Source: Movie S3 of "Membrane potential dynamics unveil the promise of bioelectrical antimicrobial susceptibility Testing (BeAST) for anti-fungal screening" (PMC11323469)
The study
The authors apply a brief electric stimulus to budding yeast (Saccharomyces cerevisiae, haploid, W303 background) and use fluorescent dyes to follow plasma and mitochondrial membrane potential, in untreated and in stressed or inhibited cells.

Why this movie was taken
It covers the mitochondrial dye in proliferative cells, with no inhibitor or UV treatment. The cells lie on an agarose pad of minimal medium with glucose, face down on a gold-electrode glass-bottom dish at 30 °C. The stimulus is an alternating signal (±1.5 V, 100 Hz) lasting 2.5 s; its exact moment on the movie clock is not stated. The single panel shows TMRM fluorescence (yellow-orange), a cationic dye that accumulates more in mitochondria whose membrane is more negative inside. Widefield imaging, 100× objective. The printed clock runs from 0.00 to 20.00 min over 61 frames, so about 20 s per frame if evenly spaced. Scale bar 5 µm.

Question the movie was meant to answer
Does the TMRM signal in proliferative yeast change around a brief electric stimulus, and if so how, where and over what time?

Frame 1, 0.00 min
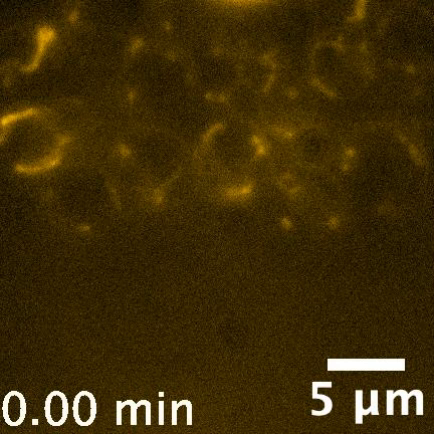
These budding yeast are holding a voltage across their mitochondrial inner membranes, and TMRM has gathered where that voltage is most negative inside. Proton pumping by the respiratory chain normally builds this potential, which drives ATP synthesis, protein import and ion transport. In glucose, yeast ferment most of their sugar and partly repress respiration, but they still need the potential for import. TMRM must first cross the plasma membrane, itself negative inside because the proton pump Pma1 exports H⁺ and K⁺ channels and transporters shape the balance. The mitochondrial signal therefore reports both membranes in series, plus mitochondrial mass and focus. The experiment asks whether a brief alternating field disturbs that arrangement.

At the start, the dye sits in short curved tubules and spots that trace the cell periphery, as expected for yeast's cortical mitochondrial network; the spots are probably tubules cut by the focal plane. Cell interiors stay dim, probably vacuole, nucleus and cytosol with little dye, so the mitochondria are polarised. Loading varies: the cell at the left edge has strongly labelled arcs, while many neighbours show only faint segments. That could mean different potentials, mitochondrial content or focal depth. The cell-free half shows only diffuse background. No response to the stimulus can be judged from one frame.

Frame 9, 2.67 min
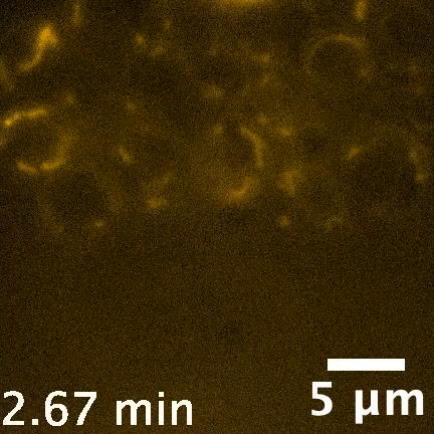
The mitochondria stay polarised and keep rearranging along the cell cortex, while TMRM declines slowly across the colony with no sudden step. In the central cell, a short spot on one flank becomes a longer curved tubule as the arc on the opposite flank fades. In the upper-right cell, label shifts from the lower rim to an arc along the upper rim. Gain on one side and loss on the other shows movement on top of the decline; tubules are probably sliding along the cortex or moving through the focal plane. In other work, budding yeast mitochondria use actin cables as tracks [PMC9409391], and they continually fuse and divide.

The brightest tubules outside the left-edge cells have lost roughly a sixth of their brightness above background by 2.67 min, while the cell-free region has barely changed. Bleaching of trapped dye or mild depolarisation would do this. The left-edge cell's tubules dim too, and its lower arc shows a gap by 2.67 min. That could be fission, but the same arc thinned near 1 min and then looked continuous again, so focus may explain it. Nothing here marks the stimulus.

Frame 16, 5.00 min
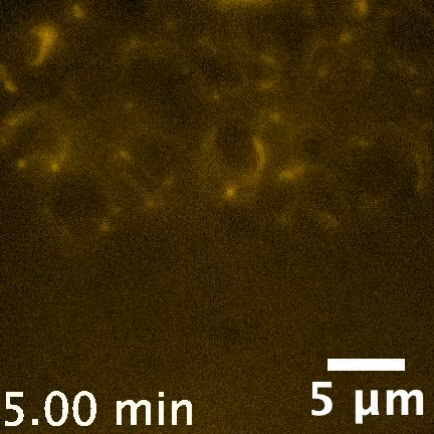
The mitochondria in the left-edge cell lose most of their sharp TMRM-labelled tubules, but in stages rather than all at once. The lower arc blurs into a haze between about 3.3 and 4 min and resolves into two spots by 5.00 min, while the upper arc stays distinct until 4.67 min and then fades. The haze suggests tubules tilting or sliding out of focus, with the spots being tubules seen end-on. Fragmentation or local depolarisation, with dye leaking into the cytosol, could look similar. The earlier gap in the lower arc had closed by 3.00 min, so it was probably focus or a transient separation, not lasting fission.

The central cell argues against a shared collapse: its flank tubule briefly joins a nearly continuous cup near 3 min and remains labelled at 5.00 min, as the lower part condenses to a spot. The upper-right cell's arc breaks into faint spots. Overall TMRM drifts slightly down, consistent with bleaching or mild depolarisation, with no synchronous step that would suggest a response to the stimulus.

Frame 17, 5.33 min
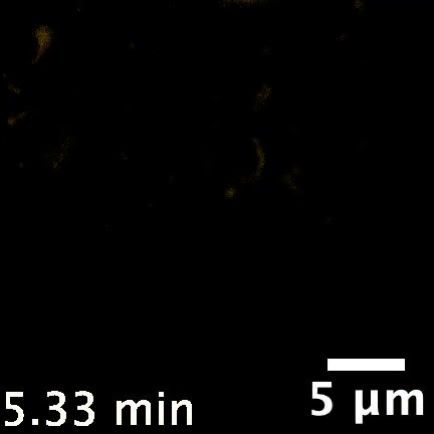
The mitochondria still hold enough TMRM to stand out from their cells, so this abrupt, shared dimming cannot be read as a collapse of their potential. The cell-free region falls from a steady glow to black in the same 20 s step, and no mitochondrial change could do that. A change in illumination or display offset, or loss of fluorescence from dye outside the cells, probably explains most of the drop. Because the background is now clipped at black, any faint cytosolic haze from released dye would be hidden too.

The central cell keeps its flank tubule and lower spot in the same places, and the upper-left cell's mitochondria keep at least half of their brightness above background, so the network has not visibly fragmented. Small changes in shape just above and beside the central cell fit continued tubule movement. The fainter segments may simply have fallen below detection.

The step probably marks the stimulus, although nothing in the frame says so: companion movies of stimulated yeast with DiBAC4(3), an anion, and ThT, a cation, also show a sudden fall in cell-free signal. Since it affects dyes of opposite charge, it is a poor guide to membrane potential. A real, smaller loss of potential could be hidden underneath.

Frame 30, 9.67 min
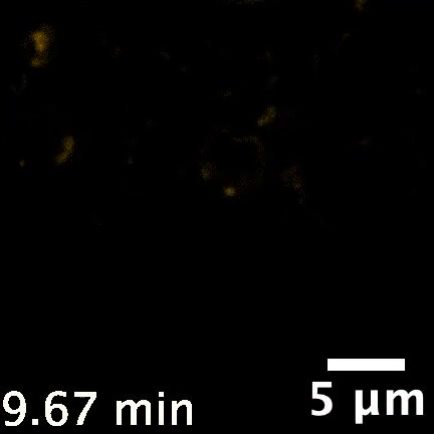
The mitochondria reach their dimmest at about 5.67 min and then regain TMRM over minutes, starting with those that were brightest. At the minimum even the central cell's flank tubule nearly vanishes. This second fall is not clear evidence of depolarisation: bright and dim mitochondria lose similar absolute amounts, as they would if the glow beneath everything kept falling. The recovery is better evidence. From about 6.00 min the upper-left cell's compact mass and the left-edge cell's flank tubule brighten steadily while the central cell's flank tubule does not, so a uniform return of light or background cannot explain it, though movement through focus could contribute.

Slow recovery would fit proton pumping rebuilding the inner-membrane voltage while dye re-equilibrates. A plasma membrane becoming more negative would also draw in more dye, without any earlier mitochondrial loss.

By 9.67 min the upper-left cell's mitochondria are clearly brighter than at 5.33 min, after a thin tail showed briefly below the mass near 8 min. The left-edge cell regains one flank tubule but not its former arcs. The central cell regains its lower spot, a second spot and a thin upper arc, suggesting rearrangement too. Most other cells remain barely visible, partly because dim label must still rise above the black clipping level.

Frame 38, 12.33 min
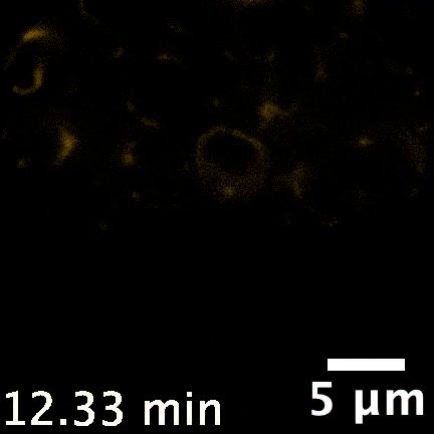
The mitochondria keep regaining TMRM, and the recovery now spreads to many more cells. Faint segments across the field strengthen over successive frames while the cell-free region stays dark, favouring renewed dye uptake over restored illumination, though refocusing could contribute and a clipped background could hide a small rise. Inner-membrane repolarisation would draw dye in over minutes, as would a more negative plasma membrane supplying more of it.

The central cell hints at the second route: from about 10.67 min its isolated spots give way to a nearly continuous rim, with haze filling the lower side around a dark body, probably the vacuole. The rim could be mitochondria lying between the vacuole and the cortex; the haze could be dye in the cytosol or mitochondria out of focus.

In the upper-left cell, a hooked tubule is clear by 10.67 min and strengthens as the compact mass above it becomes an arc. Hook and arc outline one cell, so a network that was mostly too dim to see is probably refilling, with tubule movement adding to the change. The left-edge cell just below it is separate: its flank tubule brightens and a small spot persists, but its former upper arc has not returned. Recovery therefore still differs between neighbours.

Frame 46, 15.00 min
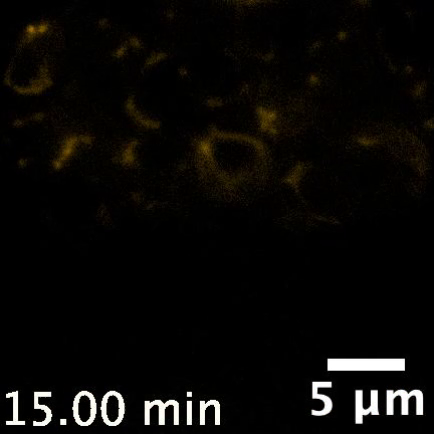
The mitochondria keep gaining TMRM gradually, with no second step, as expected if membrane potential is still rebuilding and dye is re-equilibrating. Between the left-edge and central cells, two separate segments become one curved tubule by about 14.67 min, and the upper-left cell's hook and upper arc now nearly close its outline. At the colony edge, beside the central cell, a fine tubule becomes visible by 13.00 min, bends and branches at its tip near 13.67–14.00 min, and is fading by 15.00 min, so cells at the edge are taking up dye too. New signal could come from dye entering segments that had been too dim to see, from tubules moving into focus, or from fusion; these frames cannot separate them.

Haze also strengthens around the central cell's dark body and in a broad arc at the right. Extra cytosolic dye would fit a more negative plasma membrane, but out-of-focus mitochondria could look the same. The central cell's lower spot fades after 14.00 min as its upper-left flank brightens, which suggests redistribution.

Very faint flecks now appear in the cell-free region, so the argument from its darkness weakens slightly: a rising background may have been hidden by clipping.

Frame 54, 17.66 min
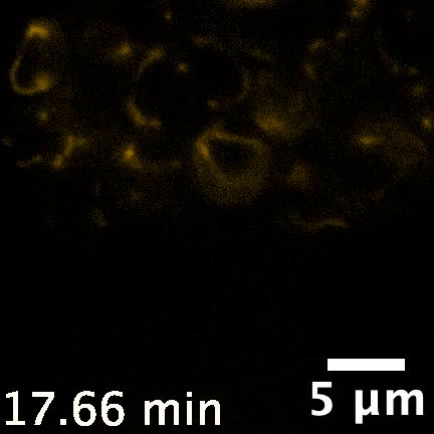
The mitochondria keep their TMRM and many gain more, while diffuse signal also builds up in a few cells. In the central cell, haze thickens between the dark body and the lower cell edge even as the flank and upper tubules sharpen. Mitochondrial depolarisation alone should dim the tubules as dye leaks out. A more negative plasma membrane, or continued dye loading, would raise both pools.

The haze spares the dark body, as cytosolic dye excluded from a vacuole would. At 17.00 min, however, the whole central cell becomes one smooth disc for a single frame: its tubules vanish and the dark body fills in, then both return by 17.33 min while tubules in the cells to its left stay sharp. That cell probably tilted or lifted out of focus, because dye could hardly leave and re-enter the mitochondria and vacuole so quickly with so little change in total signal. Out-of-focus mitochondria can therefore make this kind of haze, and they may explain much of it.

Cells differ: the compact signal just above and to the right of the central cell spreads into haze by 16.66 min, whereas the cell above and to the left keeps sharp peripheral tubules. At the right edge, an arc brightens near 16.66 min and then gives way to haze, probably through movement or focus. The cell-free region brightens only slightly.

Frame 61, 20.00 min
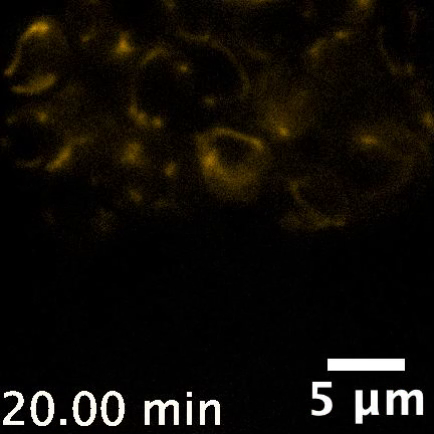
The mitochondria end the movie polarised, still rearranging and still gaining TMRM. There is no second abrupt change, but signal across the colony rises by about two-fifths between 17.66 and 20.00 min, far more than the cell-free region gains, so dye uptake or repolarisation has not reached a plateau. In the central cell, the diffuse signal below the dark body draws inward from about 18.3 min and gathers into a bright patch on the left flank by 20.00 min. Cytosolic dye should stay spread out, so this change fits out-of-focus mitochondria moving into the focal plane, although the cell's total signal also grows.

The upper-left cell's U-shaped tubule parts into an upper arc and a lower crescent only in the last frame, so fission and focus cannot be separated. The left-edge cell below it shows short tubules and spots around a dark interior, partly restoring its outline. A fine tubule sharpens along the far rim of the cell directly above the central one. At the colony edge, a second fine tubule rises from an already visible edge segment by about 19.7 min, much like the one seen there near 13–14 min.

Overall, TMRM was lowest near 5.67 min and then rose unevenly for the rest of the movie. That fits repolarisation or growing dye uptake, but the simultaneous background drop and unmarked stimulus leave the cause unproven.

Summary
Yeast mitochondria pump protons out across their inner membrane, and the resulting voltage drives ATP synthesis and protein import and draws in TMRM. The dye first crosses the plasma membrane, whose Pma1-dependent voltage [PMC12298307] sets the cytosolic supply, so the signal reports both membranes, plus focus and mitochondrial mass.

From 0.00 to 5.00 min the mitochondria held dye in cortical tubules and spots that kept rearranging, while the brightest tubules lost roughly a quarter to a third of their brightness above background. Between 5.00 and 5.33 min all signal dropped, including the cell-free background, which fell to black. Mitochondrial signal was lowest near 5.67 min and rose from about 6.00 min, but was clear in only a few cells at 9.67 min. By 15.00 min many cells had regained labelled segments, and the upper-left cell's compact mass had given way to a nearly closed outline. By 20.00 min most visible cells again showed polarised mitochondria, some with diffuse signal, and TMRM was still rising. Slow membrane repolarisation or a growing cytosolic dye supply probably explains much of this, but remains unproven.

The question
Partly. TMRM falls within one frame interval (5.00 to 5.33 min), weakens further to about 5.67 min, then rises over roughly 14 min without a plateau. The fall is shared across the field; the rise is uneven between cells. The fall is weak evidence for depolarisation, because the cell-free region darkens in the same step and bright and dim mitochondria lose similar absolute amounts. Companion movies of stimulated yeast with DiBAC4(3) and ThT, dyes of opposite charge, also show a sudden cell-free drop, so it probably marks the stimulus but not a mitochondrial response.

The rise (6.00 to 20.00 min) is the best evidence for a biological change. It differs between neighbours, and by 20.00 min the colony's mean signal above the cell-free background is at least as large as at the start and more than twice that at 5.00 min, if display settings were constant. The rise could therefore be more than recovery. ThT also climbs for many minutes in its companion movie, as a more negative plasma membrane would produce, and that would feed TMRM to the mitochondria without any change in their own voltage. The stimulus is unmarked and no unstimulated TMRM control is shown, so causation is not established.

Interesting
1. Cells reappear at different times: the upper-left cell and the left-edge cell's flank tubule lead by about 6 min, the central cell follows near 8 min, cells above it near 10–11 min, and a colony-edge tubule is visible by 13.00 min. Differences in respiration, Pma1 activity or age could set this pace, but dim mitochondria must also climb further to pass the black clipping level. Confidence is low to moderate, since focus varies too. Test with unclipped raw intensities, z-stacks and single-cell traces, alongside respiration-deficient cells and reduced Pma1 activity.

2. The upper-left cell's compact mitochondrial signal at 9.67 min becomes a nearly closed outline by 15.00 min and parts at 20.00 min. A thin tail already showed below the mass near 8 min, which favours dim tubules refilling, though the network may also spread and divide. Confidence is low. A potential-independent matrix protein, imaged in wild-type and *dnm1Δ* cells, would separate shape from voltage.

3. Haze around the central cell's dark body thickens by 17.66 min and partly gathers on one flank by 20.00 min. At 17.00 min this cell alone blurs into a disc for one frame and then returns, so out-of-focus mitochondria can make such haze and probably contribute strongly; cytosolic dye supplied by a more negative plasma membrane remains possible. Confidence is low. Confocal imaging with a vacuole marker and a plasma-membrane potential dye would test this.

